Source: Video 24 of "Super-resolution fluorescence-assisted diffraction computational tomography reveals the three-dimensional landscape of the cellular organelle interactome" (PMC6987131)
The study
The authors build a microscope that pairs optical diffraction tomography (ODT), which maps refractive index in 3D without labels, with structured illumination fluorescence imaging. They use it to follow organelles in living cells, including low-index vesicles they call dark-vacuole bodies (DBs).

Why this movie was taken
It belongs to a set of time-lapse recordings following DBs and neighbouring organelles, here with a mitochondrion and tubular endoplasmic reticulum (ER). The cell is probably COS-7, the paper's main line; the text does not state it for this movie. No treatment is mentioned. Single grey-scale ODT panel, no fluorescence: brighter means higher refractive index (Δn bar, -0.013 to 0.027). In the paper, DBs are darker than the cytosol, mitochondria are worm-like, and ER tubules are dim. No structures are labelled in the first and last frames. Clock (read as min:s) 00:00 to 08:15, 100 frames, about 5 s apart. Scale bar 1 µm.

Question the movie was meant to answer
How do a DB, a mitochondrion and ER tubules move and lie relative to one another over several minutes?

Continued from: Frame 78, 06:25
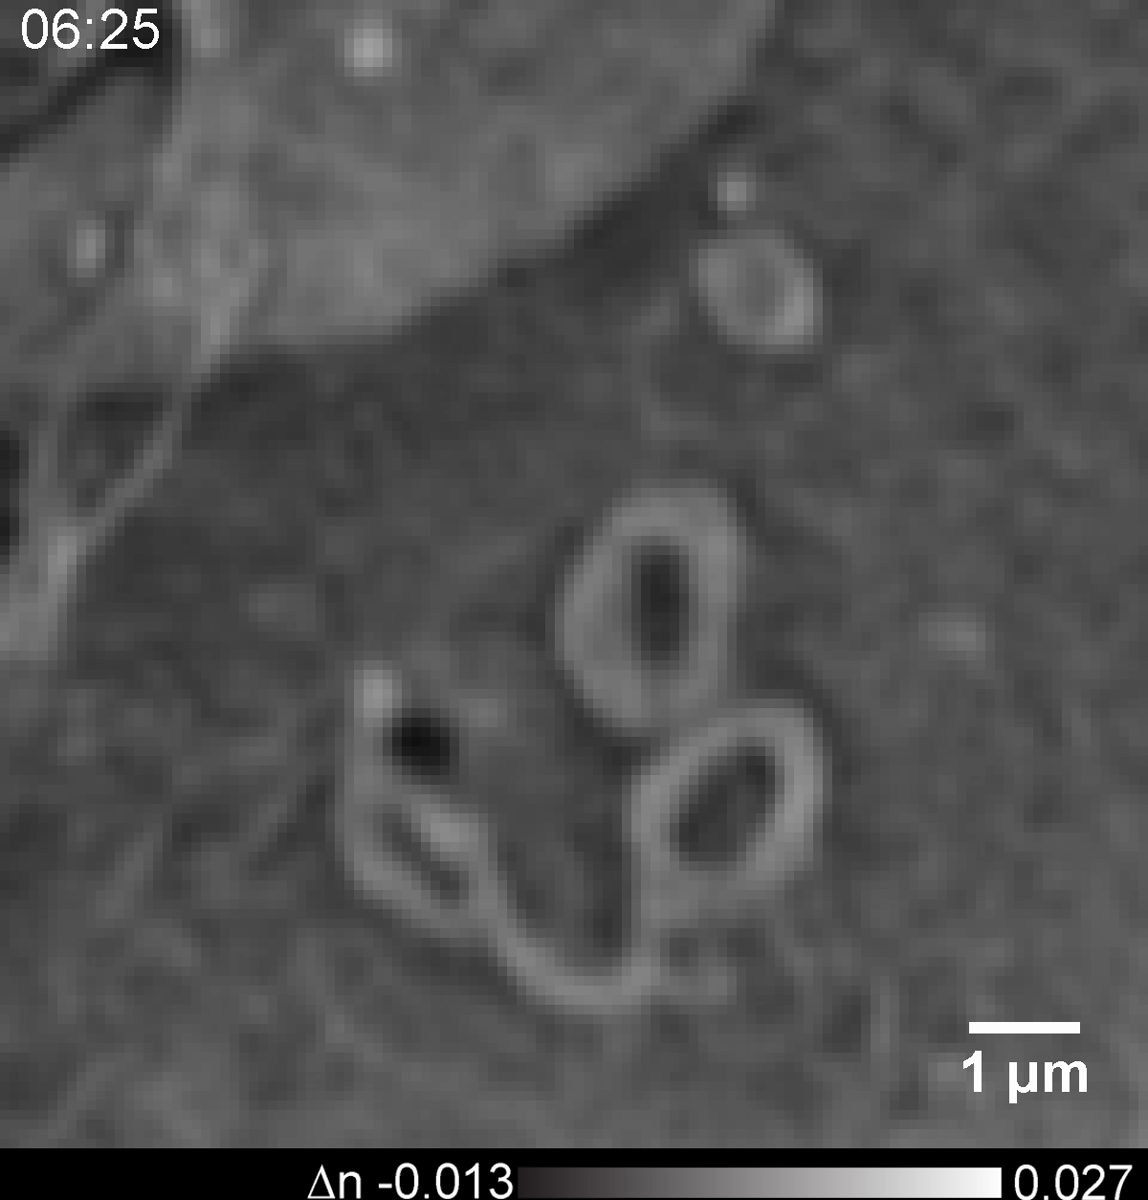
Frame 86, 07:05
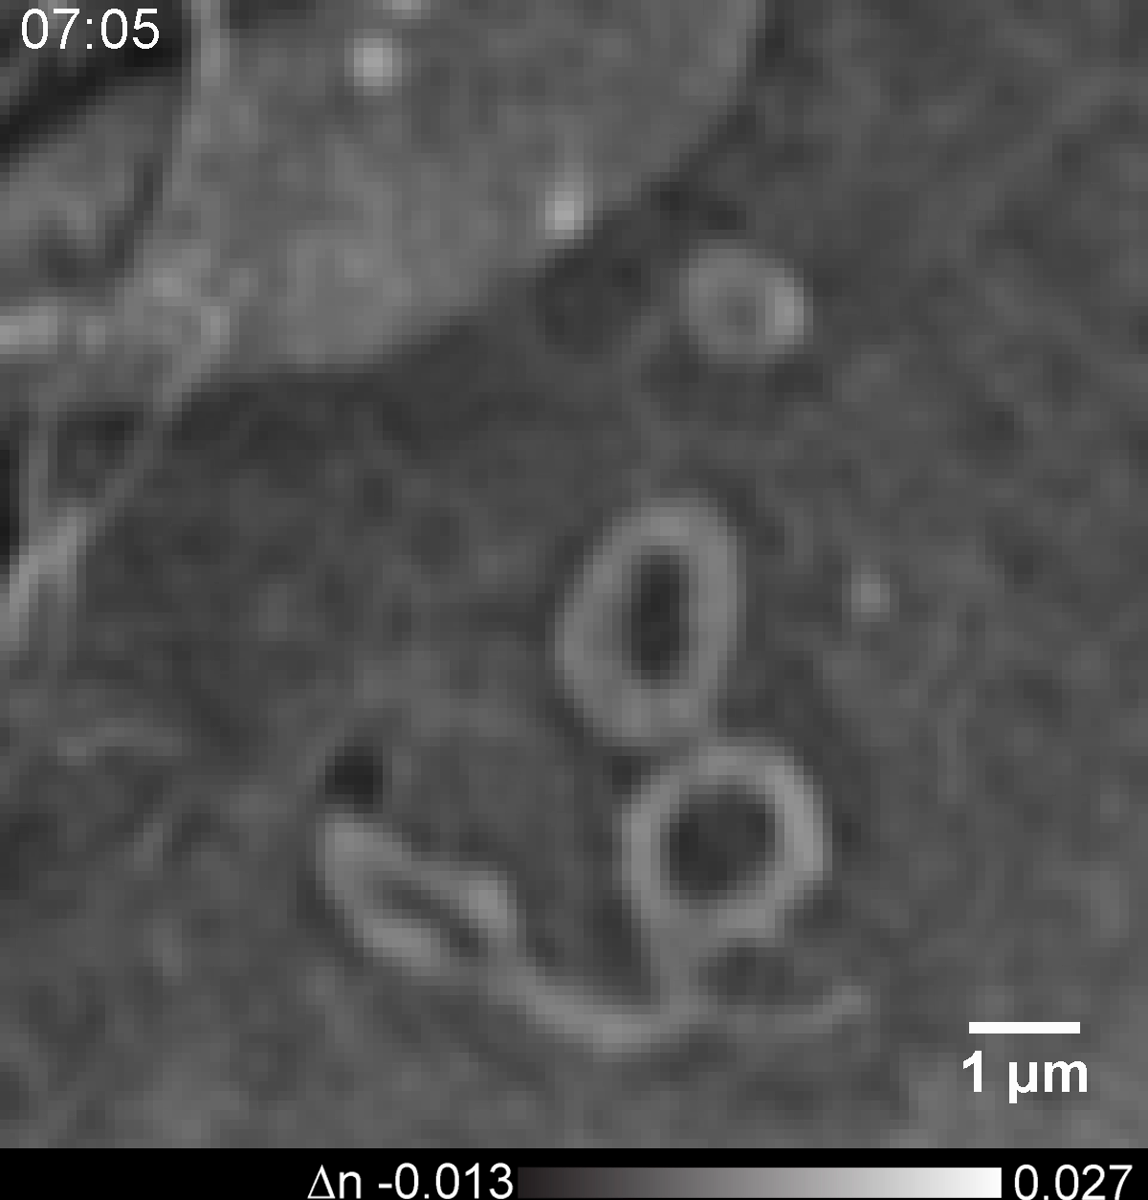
The mitochondrion puts out a long, thin process at the neck-side corner while its smaller loop pulls back. The stub there lengthens by about 1 µm, mostly before 06:50, into a dim strand with a slightly brighter end. Progressive growth from this corner now favours a mitochondrial tubule drawn out by a motor: in COS-7 cells kinesin-1 (KIF5B) extends and retracts such tubules, mostly from ER contact sites (PMC7478960). An ER tubule entering focus remains possible. The larger loop rounds up by 06:50, so this pull is not stretching it.

The smaller loop's tip fades and retracts about 1 µm, leaving a flattened fold. The DB first moves roughly 0.4 µm off the tip, then returns, and between 06:45 and 06:55 moves about 0.7 µm across the shortened tip toward the outside. It loses about a third of its low-index contrast as it crosses while the mitochondrion keeps its own, so it probably passes above or below the tip. It stays nearby but changes sides, so trapping behind the tip or a slack tether fits better than a fixed contact. A faint arched strand, probably ER, appears on the DB's other side by 06:35.

The granule leaves the ring-like body by 06:45 and reaches the denser region's edge, so their association was not lasting.

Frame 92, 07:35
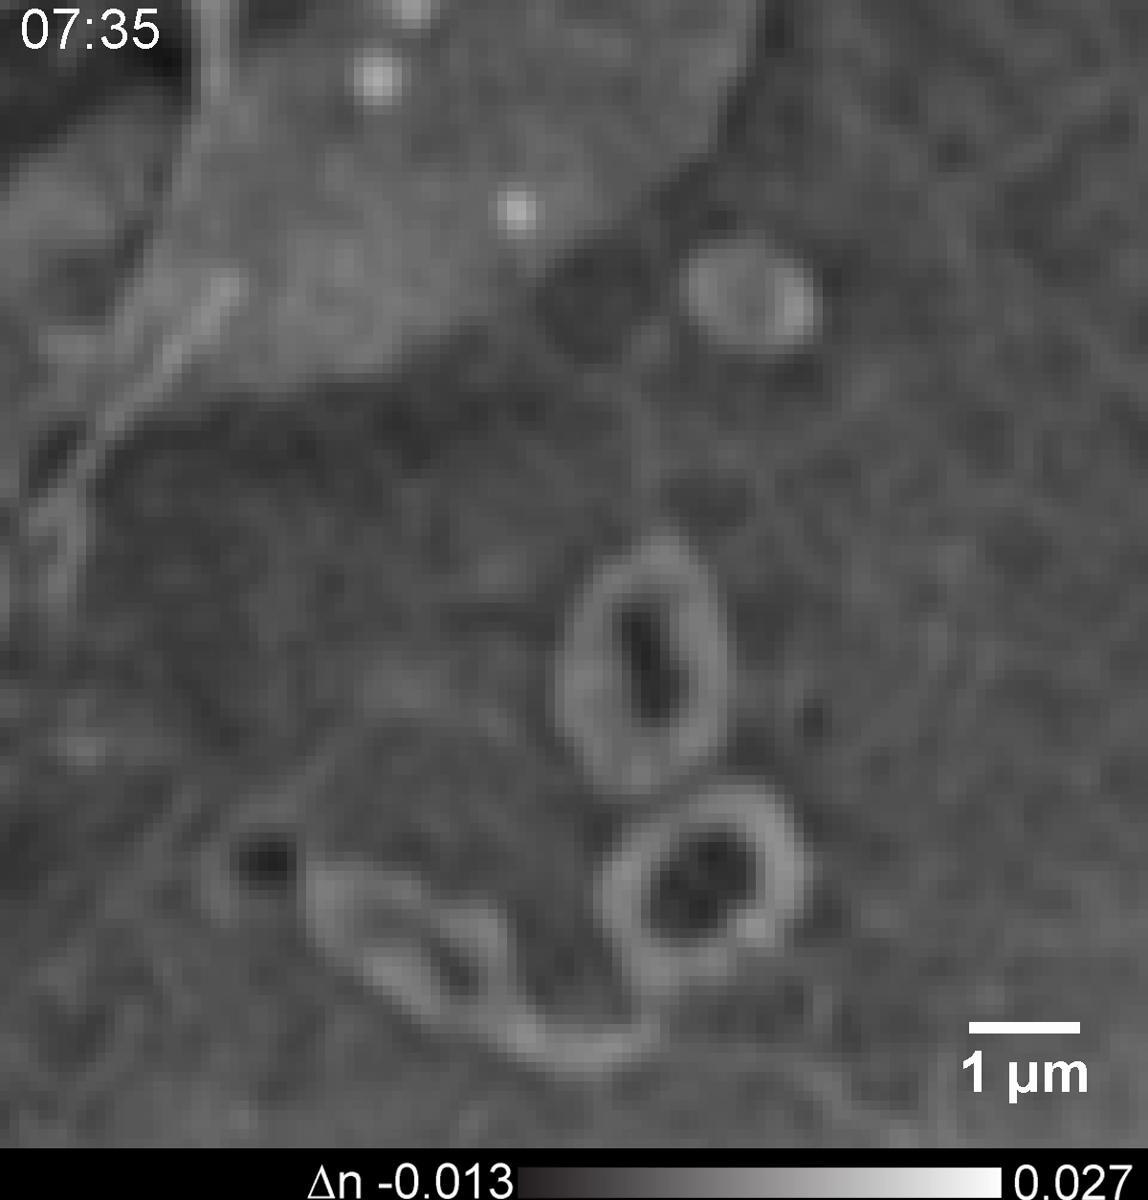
The DB slips round to the outside of the smaller loop's tip, leaving the U but not this tip. It creeps about 0.4 µm around the tip until 07:25, jumps roughly 0.6 µm in 5 s, then slows, ending outside the tip. Its distance from the nearest mitochondrial edge does not grow during the jump, so it slides along the tip rather than leaving it. This rules out one fixed attachment point but leaves a sliding or loose contact open. The larger loop, neck and smaller loop shift the same way during that jump, but by much less, so shared flow or jostling alone is unlikely to account for it. A faint strand, probably ER, runs alongside the DB and roughly parallel to its path; the two could share a microtubule, or the ER could guide the DB.

The thin process at the neck-side corner swings outward and dims to ER-like contrast, weakening my preference for a mitochondrial tubule; thinning or defocus could also explain this. The larger loop becomes a tilted oval by 07:25, so load has returned. The separate elongated mitochondrion drifts the same way and its far end tapers, suggesting a pull there.

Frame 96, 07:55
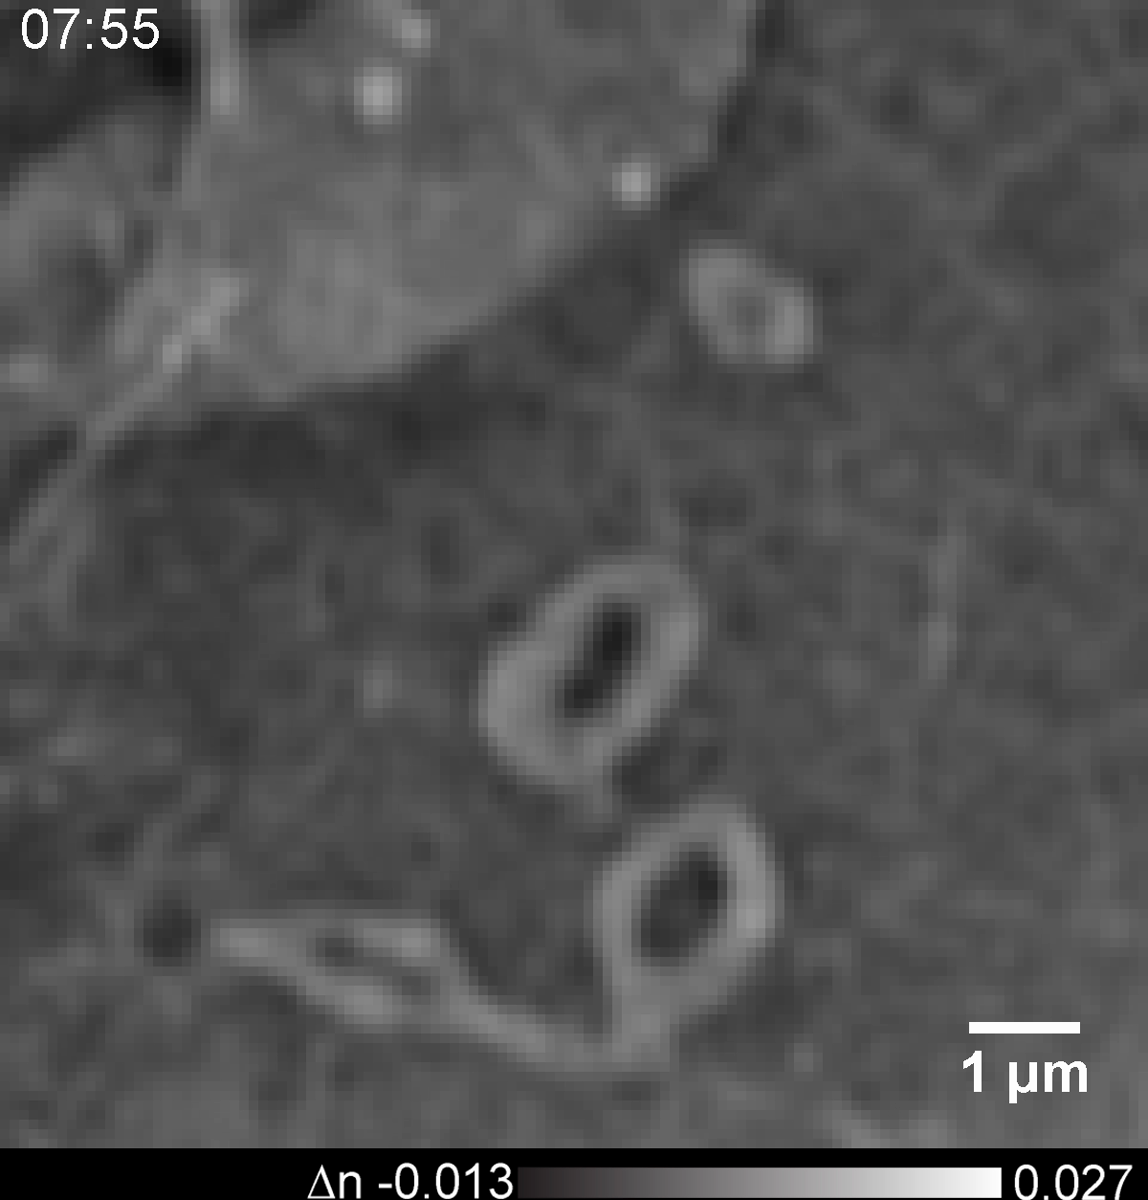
The DB and the tip of the mitochondrion's smaller loop advance together. The DB covers about 1.1 µm in steps of 0.2 to 0.4 µm, and the tip follows by about 0.9 µm, tapering toward it as the loop flattens and the connecting arm straightens; the distance between them barely changes. A DB-side motor towing the tip through a loose contact would fit, as would motors on both or a mitochondrial tip pushing the DB; 5 s sampling does not show which leads. The DB fades further by 07:55 while the mitochondrion does not, so it is probably also moving out of the focal plane.

That stretch appears to reach the bend, which sharpens into a V by 07:55, while the larger loop rounds until 07:45 and then narrows into a tilted oval. On the other side of the bend, the dim process from its neck-side corner straightens to about 2 µm by 07:45 and can no longer be followed by 07:55. The separate elongated mitochondrion rotates and thickens at its near end, suggesting its load has shifted. A thin strand, probably ER, becomes clear beyond it by 07:50.

The granule waits until 07:45, then runs about 1.1 µm back toward the ring-like body, suggesting bidirectional transport.

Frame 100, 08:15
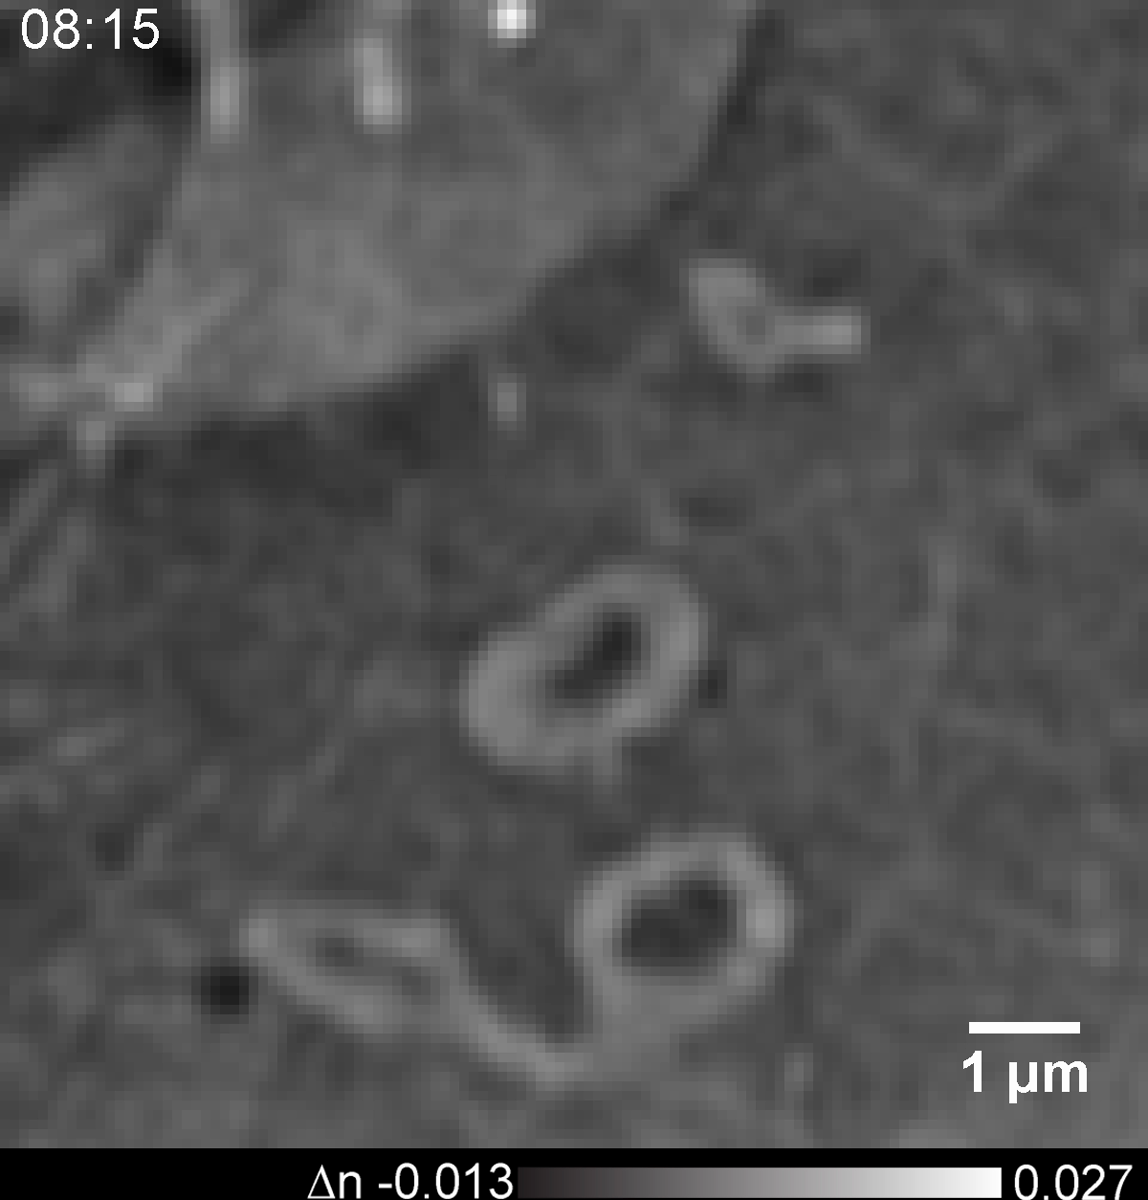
The DB and the tip of the mitochondrion's smaller loop retract together, as if a shared pull had let go. Both advance slightly until 08:00; in the next 5 s the tip blunts and retreats about 0.4 µm, while the DB moves back roughly 0.7 µm. A DB merely pushed by the tip need not return with it, so a loose contact gains support, although motor reversal or flow would also fit. The DB then wobbles by about 0.3 µm beside a nearly still tip, suggesting slack. Its low-index contrast partly recovers, so its fading just before was at least partly a shift in depth rather than a lasting change in its lumen. The larger loop rounds by 08:10 and the bend's neck-side corner flattens, consistent with unloading.

The separate ring-like mitochondrion opens into a hook by 08:00 and keeps an extended arm, so it was probably a curled rod rather than a closed donut, though ring breakage is possible. Its neighbouring granule waits, then covers about 1.3 µm after 08:05 and continues into the cytoplasm, typical of motor transport.

Over eight minutes, the DB has stayed near this mitochondrion while changing partners; a lasting ER tether was never resolved.

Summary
Mitochondria, a dilute, low-index dark-vacuole body (DB) and probable ER strands share crowded cytoplasm, where motors, contacts, flow and membrane elasticity may all move them. The folded mitochondrion repeatedly stretched over tens of seconds and recoiled within 5–10 s (by 00:50, 01:35, 04:10). Its larger loop collapsed by 02:35 and reopened by 02:55, so that change was reversible. The DB followed early recoils, moved partly independently from 01:55, and left the hollow of the U at 04:30. From 05:10 it stayed mostly beside the smaller loop's tip, moving out and partly back with it by 06:25, crossing to its outside by 07:05, and advancing then retreating with it from 07:35 to 08:15. Its low-index contrast weakened after 05:05 and partly recovered at the end, while the mitochondrion's held steady, so changes in depth probably contribute. A thin process came and went at the bend's corner from 05:10 and grew longest between 06:30 and 07:45; whether it was mitochondrion or ER stayed open. Several organelles and the dense region's edge also shifted roughly 2 µm the same way overall, so cell movement, flow or stage drift underlies the slower net displacement, but is too slow to explain the fast steps.

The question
The movie answers this partly. It clearly shows that the DB stays close to one mitochondrion while changing position: inside the bend (00:00), beside the neck-side arm (02:35), in the gap between mitochondria (04:30), in the notch by the smaller loop's tip (06:25) and outside that tip (08:15). In the image plane, its centre stays within about 0.6 µm of a mitochondrial edge throughout, and at a nearly constant 0.35–0.45 µm from 06:25 on. This rules out a short, fixed tether to the bend. Caging fits the early minutes, but not the exit from the U; a loose, sliding contact fits the later co-movement better, without proving it. The ER is answered poorly: faint strands pass nearby (00:00, 05:30–05:40, 06:35–07:35), but their identity, contacts and influence on movement remain unresolved. The strand outside the bend stayed in place through the early pulls and recoils, so it gave no sign of driving them.

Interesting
1. The DB and mitochondrial tip advance and retreat together twice (05:45–06:25 and 07:35–08:15). This could be a temporary contact, with either organelle towing the other. Fairly sure of the co-movement, unsure of contact. Test: faster 3D imaging with mitochondrial and DB-membrane labels, plus a proximity reporter once the DB's identity is known.

2. Thin processes recur at the bend's neck-side corner (05:10, 05:30, 05:55–07:45), and the larger loop rounds as one retracts (05:30–05:45). This suggests a repeated pulling site, perhaps a microtubule crossing or ER contact; in COS-7 cells kinesin-1-driven mitochondrial tubules start mostly at ER contacts (PMC7478960). Fairly sure of recurrence, unsure of cause. Test: label mitochondria, ER and microtubules together, then acutely inhibit kinesin-1 or depolymerise microtubules.

3. A ring-like mitochondrion becomes a hook with an extended arm by 08:00. A curled rod may have uncurled, or a closed ring may have broken. Sure of the shape change; the curled rod is only the likelier reading. Test: 3D outer-membrane and matrix imaging, with bleaching of one matrix region to see whether fluorescence exchanges across the suspected seam.

